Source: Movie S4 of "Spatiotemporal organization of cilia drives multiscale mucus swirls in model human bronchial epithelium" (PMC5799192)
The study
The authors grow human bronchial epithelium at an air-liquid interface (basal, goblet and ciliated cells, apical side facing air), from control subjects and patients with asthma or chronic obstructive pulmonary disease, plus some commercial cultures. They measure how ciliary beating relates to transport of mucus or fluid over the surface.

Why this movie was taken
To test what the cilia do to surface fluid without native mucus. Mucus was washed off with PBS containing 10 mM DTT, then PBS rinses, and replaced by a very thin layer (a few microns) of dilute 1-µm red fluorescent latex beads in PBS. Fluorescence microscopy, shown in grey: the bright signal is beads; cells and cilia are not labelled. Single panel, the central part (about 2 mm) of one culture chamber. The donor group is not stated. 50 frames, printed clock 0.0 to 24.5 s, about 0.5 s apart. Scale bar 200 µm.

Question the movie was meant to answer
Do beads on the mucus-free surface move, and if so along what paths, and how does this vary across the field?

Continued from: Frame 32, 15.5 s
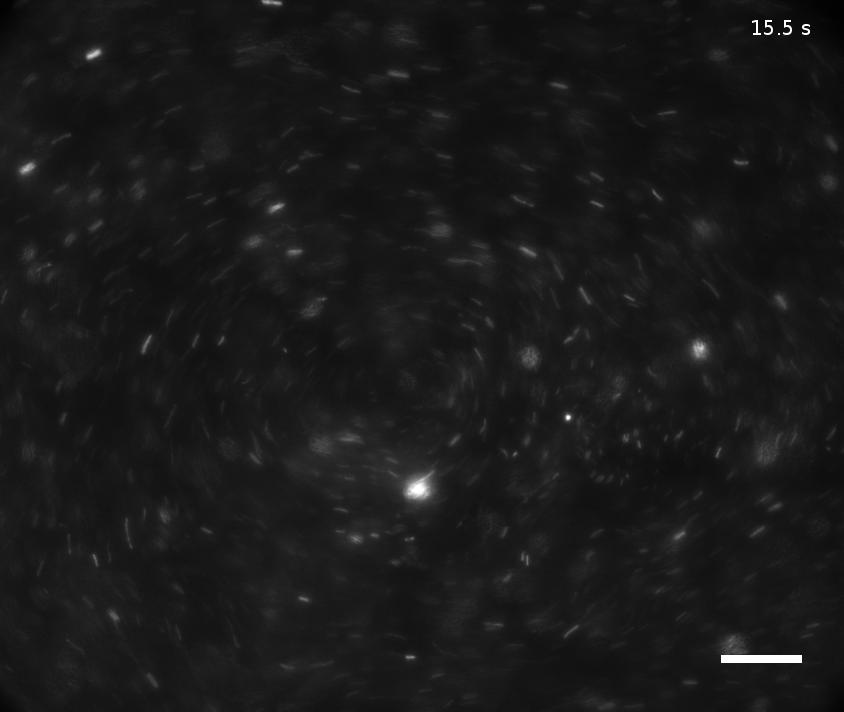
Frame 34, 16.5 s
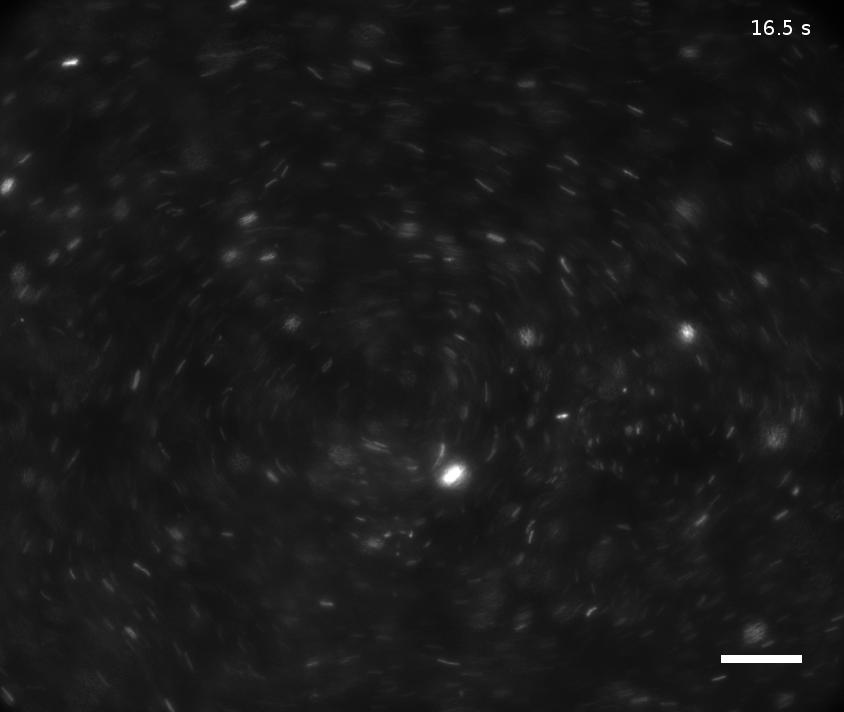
The cilia keep the vortex turning around a centre that is now easier to place. The faint clump in the slow core has almost stopped, moving no more than about 5 µm/s, while the aggregate some 265 µm away travels at right angles to the line joining them, as expected if the clump sits near the point where opposing drives cancel. The aggregate quickens from about 60–80 to 95 µm/s as it turns up and right, so it has entered better-driven liquid and still shows no return to its early slowness. Its strand swings further, to point up and slightly left, probably turned by sheared flow, and it may be coming away.

In the weak patch, the stalled bead stays put for about half a second, then shifts left at roughly 25 µm/s and becomes a short streak. Restarting rules out permanent sticking, but brief adhesion or a local flow null both remain possible. The clump to its upper left climbs at about 50 µm/s throughout, so the stall was local.

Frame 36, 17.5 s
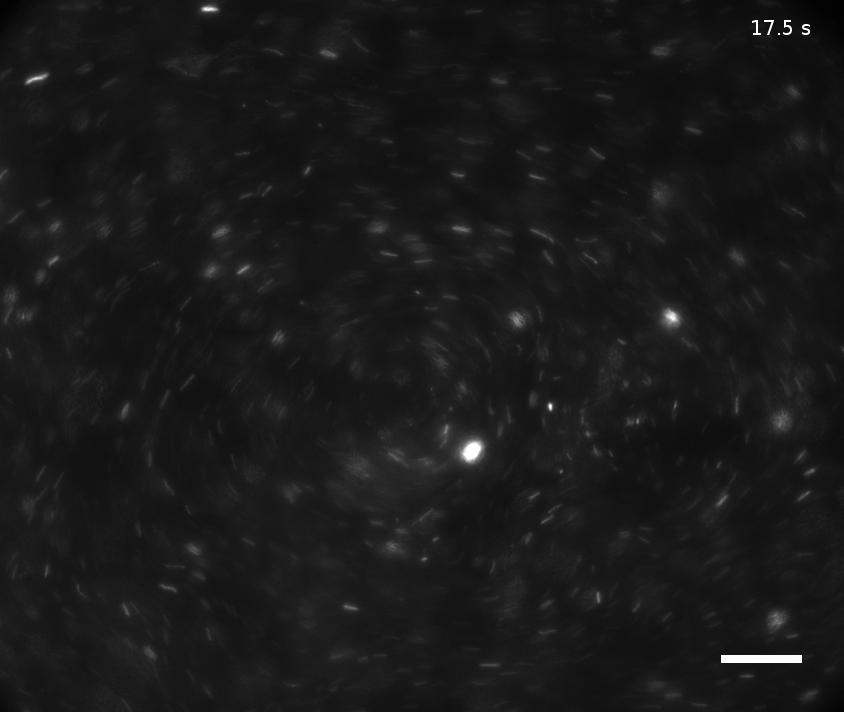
The cilia keep the vortex turning while the aggregate dips briefly, from about 90 to 65 µm/s, as it bears up and right. The dip spans only one half-second step and stays well above the 40–60 µm/s of 0–2 s. It also follows a track some 30 µm farther from the centre, so it does not yet show whether the early slow stretch persists. Its strand now looks like a separate particle, probably beads or mucus detached or merely passing alongside: the two are about 80 µm apart, up from some 60, with no visible link, and it climbs more steeply on an inner track at about 60 µm/s.

At the weak patch's left edge, the bead that had stalled heads left at nearly 50 µm/s, then turns up at about 35, leaving a hooked streak. Liquid there thus bends from sideways into the general climb, which favours a local flow null over adhesion as the cause of its stall. Farther up this flank, a bead bends left and quickens from about 65 to 90 µm/s. The core clump drifts left at about 15–20 µm/s, so, in a counterclockwise swirl, the true centre probably lies slightly below it.

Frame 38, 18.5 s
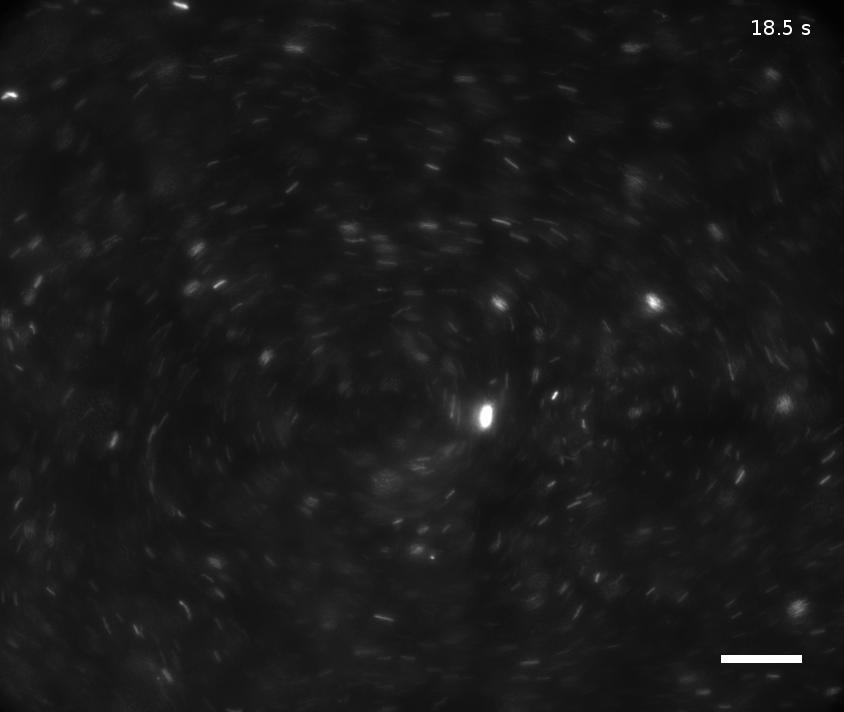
The cilia now drive the aggregate briskly up the inner right flank: it recovers from about 65 to 80–105 µm/s and steepens until it climbs almost straight up. It passes here about 45 µm farther from the centre than at 2 s, so its early slowness may have belonged to that inner track, or may have passed. The separated particle first lags at about 35 µm/s, so the aggregate draws level roughly 80 µm away. Drive thus changes over a few cell widths.

At the weak patch's edge, the bead that had stalled climbs at only about 25, then 35–40 µm/s, and veers slightly right. It again follows the branch-like detour seen earlier, consistent with a lasting local arrangement of cilia. Farther out, left-flank beads still travel at about 60, the quickest at 80. The faint core clump drifts left and down at about 25 µm/s, so the centre probably lies to its lower right.

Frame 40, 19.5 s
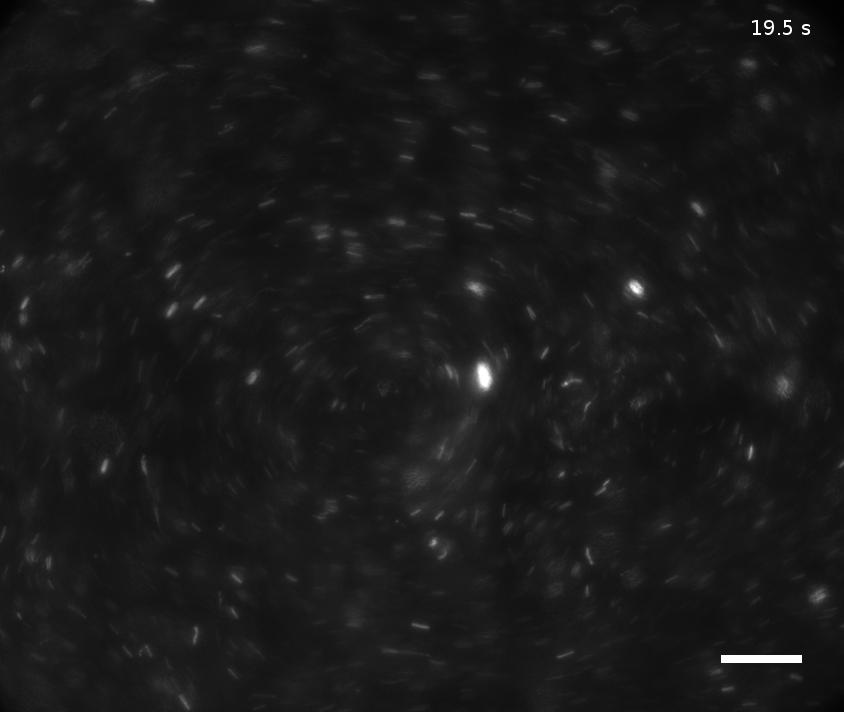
The ciliated cells along the inner right flank now drive the aggregate at about 95–105 µm/s, its briskest stretch of this second lap, straight up and then slightly left. A bead on its inner side, apparently the companion I tracked earlier, has picked up from about 35 to 85–95 µm/s and stays level some 85 µm away. Strong drive there probably spans at least several cell widths.

Only about 200 µm farther out, the bead that had stalled goes the other way: it veers rightward at roughly 40–60 µm/s and leaves a curved streak, heading back into the weak patch. A bead just above it also climbs up and right, at 50–60 µm/s, so both are probably on the branch seen earlier.

Above the patch, a sharp bead makes a hooked trace, then heads up and left at about 70 µm/s, perhaps after meeting cilia tips or a few misaligned cells.

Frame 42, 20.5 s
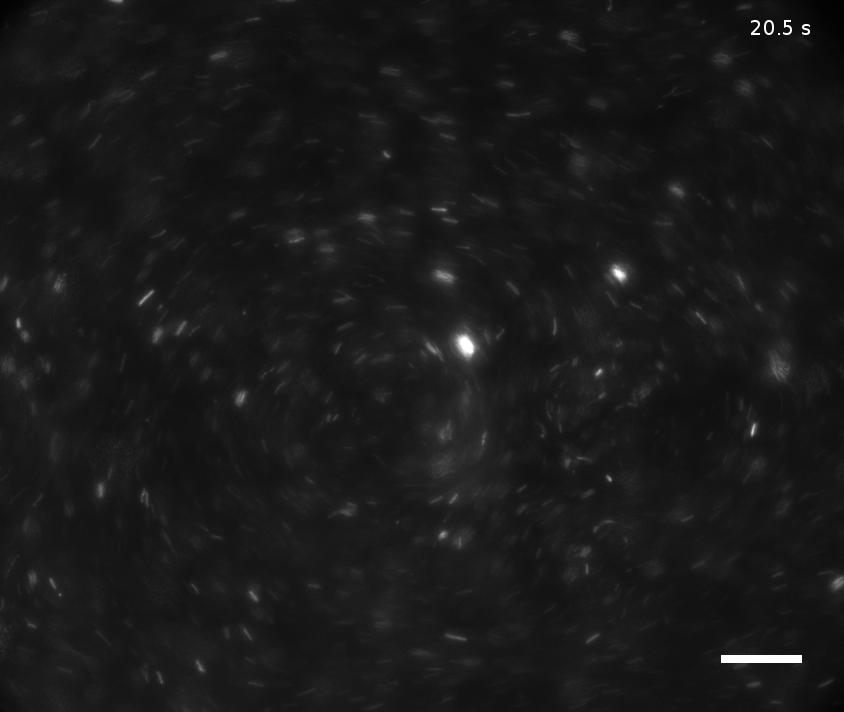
The ciliated cells of the inner right flank now steer the aggregate around the top of the vortex: it bends up and left and eases from about 100 to 80–85 µm/s. Its inner companion turns with it but slows more, from about 85 to 55, still some 80 µm away, so drive weakens toward the core.

At the weak patch, fluid on the branch divides again. One bead turns from up and right to straight up at about 65–70 µm/s, the detour back to the vortex seen at 8 and 14 s. A neighbour, at first only some 90 µm away, instead runs rightward into the patch at about 85–115, then slows to about 50 as its streak shortens. Lower in the patch, another bead makes a hook and nearly stalls at about 25 µm/s, shrinking to a point. Repeated splitting and stalling at the same places support a lasting arrangement of the cells. The beads deeper inside nearly all still climb, at about 35 µm/s, so sparse or weakly beating cells look likelier there than opposed ones, though contact with cilia tips could cause the hook. Left-flank beads still descend at about 45–75.

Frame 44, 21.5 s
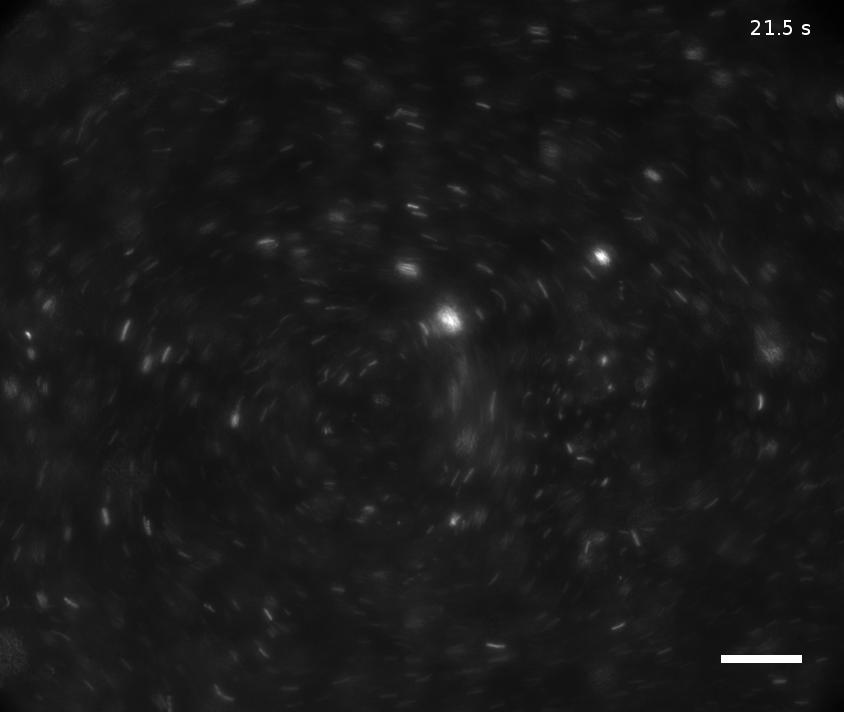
The cilia of the inner right flank carry a train of faint particles up behind the aggregate, probably loose bead clumps or residual mucus. Several climb at about 70–90 µm/s, so strong drive persists there after the aggregate has passed. The aggregate itself eases from about 80 to 70 µm/s as it bears up and left. Its inner companion manages only about 50 and climbs more steeply, closing the gap from about 82 to 66 µm, while the core clump creeps downward at about 10. That clump, which was climbing at 15.5 s, has since turned left and then down, tracing about half a small counterclockwise loop some 35 µm in radius. The core thus turns with the rest of the vortex, in a similar time per lap, but slowly because it lies so near the centre.

At the weak patch, the two diverging beads meet different fates. The one that turned upward bends left at about 95–110 µm/s, completing the detour into the vortex. The bead that appears to be its neighbour slows to about 30 and creeps upward, its streak shrunk almost to a point. About 200 µm thus separates aligned drive from near-stagnation, as expected at a fixed boundary between ciliated-cell groups, though bead height could contribute.

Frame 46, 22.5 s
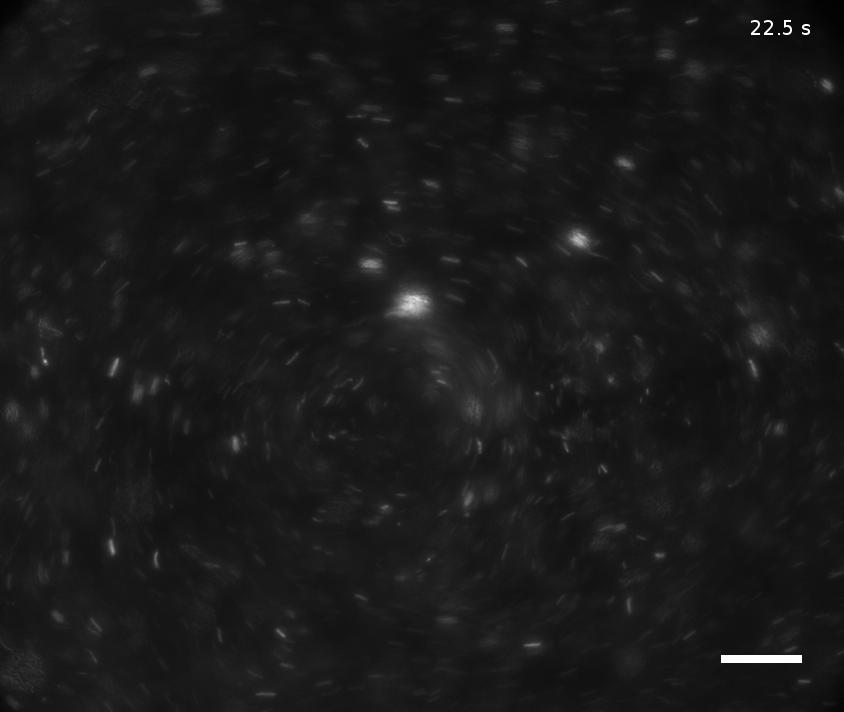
The ciliated cells at the top of the vortex now push the aggregate harder. It speeds up from about 70 to 100 µm/s while turning nearly leftward, and gains slightly on the round bead clump ahead, which holds about 90. Its earlier slackening was therefore a short dip. The companion lies only about 50–60 µm away and now looks like a tail reaching down and left from the aggregate. It may have been drawn in by the sheared flow, or be the same loosely tethered strand, so my idea that it had detached is uncertain.

The train behind follows the same curve: an outer clump climbs at about 90 µm/s, while beads nearer the core make roughly 50 and the core clump less than 20. This again fits weaker net drive toward the centre.

In the weak patch, the slow bead still creeps upward at about 30–35 µm/s. It also grows fainter and more diffuse, so a change in height may contribute to its slowness.

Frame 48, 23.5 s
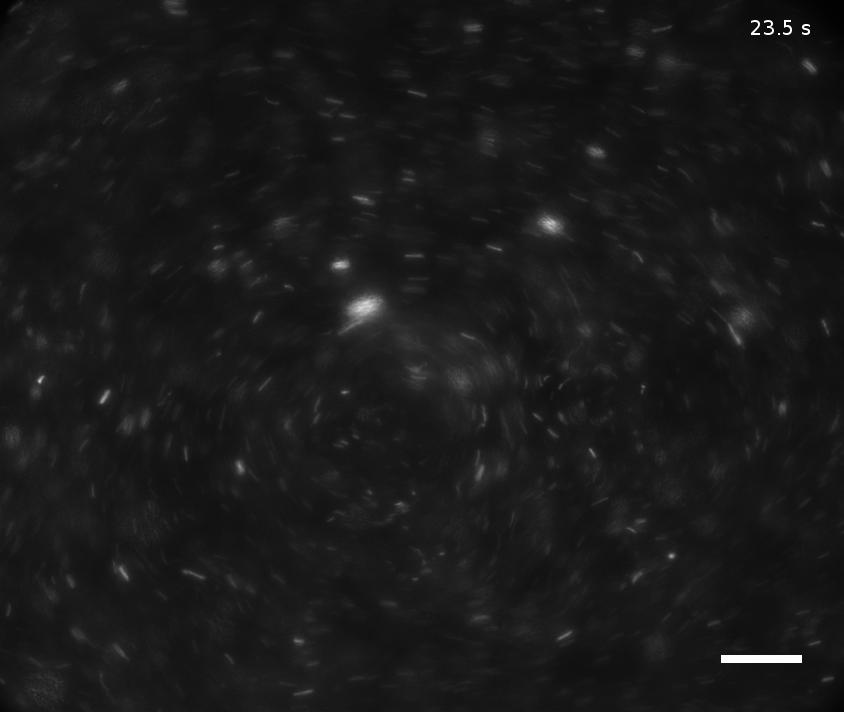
The cilia at the top of the vortex now carry the aggregate at a steady 120 µm/s or so, its fastest stretch, up from about 100, as it passes through due left and begins to bend downward. A bead clump on the track just outside slows from about 85 to 65–70 µm/s, so their separation shrinks from roughly 140 to 120 µm. On its first lap the aggregate made about 100 µm/s as it passed through due left, some 70 µm nearer the centre. The same region therefore drives it briskly again, and a little faster on this outer track, though its height may also differ.

The strand lies against the aggregate, moves at nearly the same speed and swings to point ahead and inward, as at 11.5 s. It may still be tethered by something too thin to see, but a clear gap of about 80 µm separated the two from 17.5 to 20.5 s, so a particle carried back alongside by the converging flow remains possible. Behind, the train clump makes about 85 µm/s and beads nearer the core about 60.

Below the weak patch, one bead moving right slows from about 40 to 20 µm/s and shrinks to a point, while a neighbour climbs at about 75, so drive there remains patchy.

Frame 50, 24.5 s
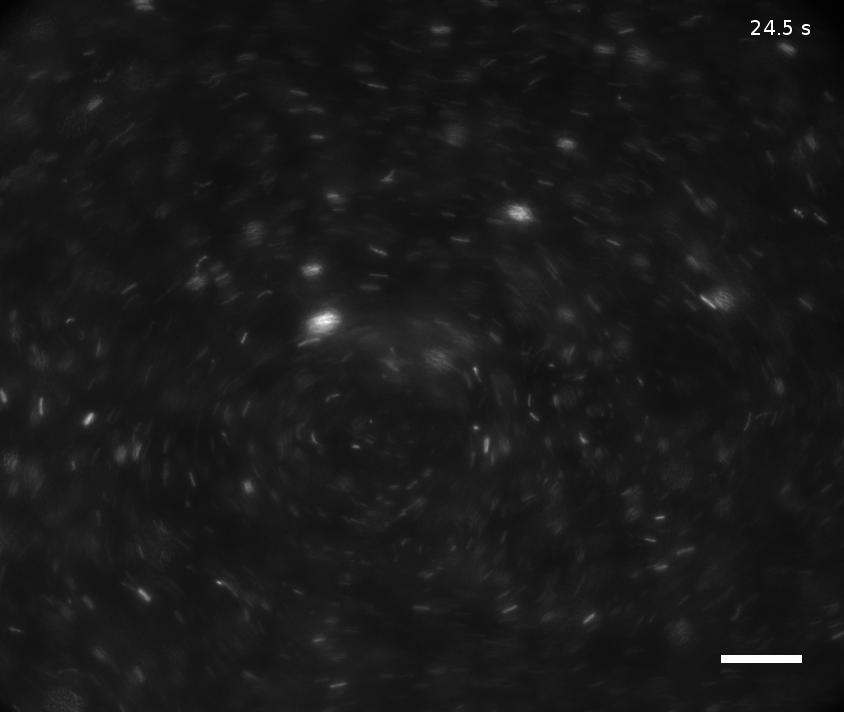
The cilia still hold the swirl in the last frame, and its drive remains non-rigid. The aggregate eases from about 120 to 100 µm/s as it turns down and left, close to its 95–100 µm/s at the same turn at 8 s, so one lap takes roughly 16–17 s. It now lies some 90 µm farther from the centre than it did then. On this inner track it slips past the clump outside it, which holds only about 70 µm/s. The strand keeps its place ahead, whether tethered or carried alongside.

Below the weak patch, the bead that had almost stopped restarts right and slightly upward at about 50–60 µm/s and draws out into a streak again, so it was not permanently stuck. On the outer right flank, a sharp bead at 100–120 µm/s overtakes a diffuse clump at about 70. Being so close together, they probably differ in height or size, a reminder that not every speed difference here reflects the cells below.

The vortex and slow patch persist for 24.5 s, most simply because stroke directions are stable in the epithelium over this time. In similar cultures they turn by at most 35–40° in 24 h under moving mucus, and their coordination is lost within three days of replacing mucus with medium (PMC7242329). The order seen here is thus probably inherited from earlier mucus flow.

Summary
The ciliated cells of this bronchial epithelium drive the thin film lying over them as one counterclockwise vortex that fills the roughly 2-mm field and persists from 0 to 24.5 s. Viscosity would stop an unpowered swirl almost at once, so continuous beating is the simplest source, with stroke direction probably turning from cell to cell around the centre. The cilia themselves are not visible. Away from the core and the weak patch, tracked beads mostly travel at about 50–95 µm/s, typically near 70. Within about 200 µm of the centre speed falls off toward it, and a core clump at 20 µm/s or so traces about half a small loop (15–21.5 s). On the right, a patch a few hundred microns wide slows beads to about 30 µm/s throughout. They still drift mainly upward with the vortex, though some hook or stall, and others return to it along the patch's edge (8, 14 and 20.5–21.5 s). The aggregate completes about 1.4 laps in all, one of them between 8 and 24.5 s. Its early slowness (0–2 s) did not recur at 18.5–19.5 s, but it then passed on a track roughly 45–60 µm farther out. So not every slowdown can be assigned to particular cells.

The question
Yes, the beads move without native mucus. Most follow nearly circular, counterclockwise paths around one centre, shown best by the curved streaks and aggregate positions at 8, 14, 19.5 and 24.5 s. Transport is slow in the core, fairly uniform over much of the surround and weak and irregular in the right-hand patch. At its edges, paths split, hook or stall (3.5, 8, 15.5–16.5 and 20.5–21.5 s). The movie answers clearly that motion occurs and which overall path it takes, but only partly how it varies, because bead height and clump size also affect speed. It does not show stroke directions, the chamber edge, other cultures or the same film with mucus. In similar cultures moving mucus slowly aligns the strokes, and their coordination fades within three days of replacing it with medium (PMC7242329). This swirl is therefore probably order left by earlier mucus.

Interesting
First, speed hardly rises with radius beyond about 200 µm. In the same study's movie of a chamber-wide mucus swirl, by contrast, speed climbs nearly in proportion to radius, from about 3 µm/s near the centre to about 19 near 0.9 mm, as in a turning disc. A watery film probably reports the local push of the cilia, whereas a gel couples distant cells mechanically. I am fairly sure of both profiles, less of the cause, since mucus is also viscous and the culture may differ. Velocity mapping with high-speed imaging of beating, before and after washing one culture, would test it.

Second, the right-hand patch lasts throughout and has a branching edge. Because nearly all beads inside drift the same way at less than half the usual speed, sparse, immature or weakly beating ciliated cells look likelier than opposed strokes, which may matter only at the edges. I am confident that it persists, moderately so about the cause. Staining acetylated tubulin and basal-foot orientation after tracking, plus focus control, would distinguish these from bead height.

Third, the aggregate spirals outward: at the same turn it lies roughly 90 µm farther from the centre at 24.5 s than at 8 s. Tracked beads beyond about 450 µm also drift outward, by 4–5 µm/s on average. This could mean upwelling in the inner region and outward surface flow, a thinning film or an effect of particle size. Confidence is moderate in the drift and low in the cause. Tracking beads of several sizes in three dimensions over many laps would test it.

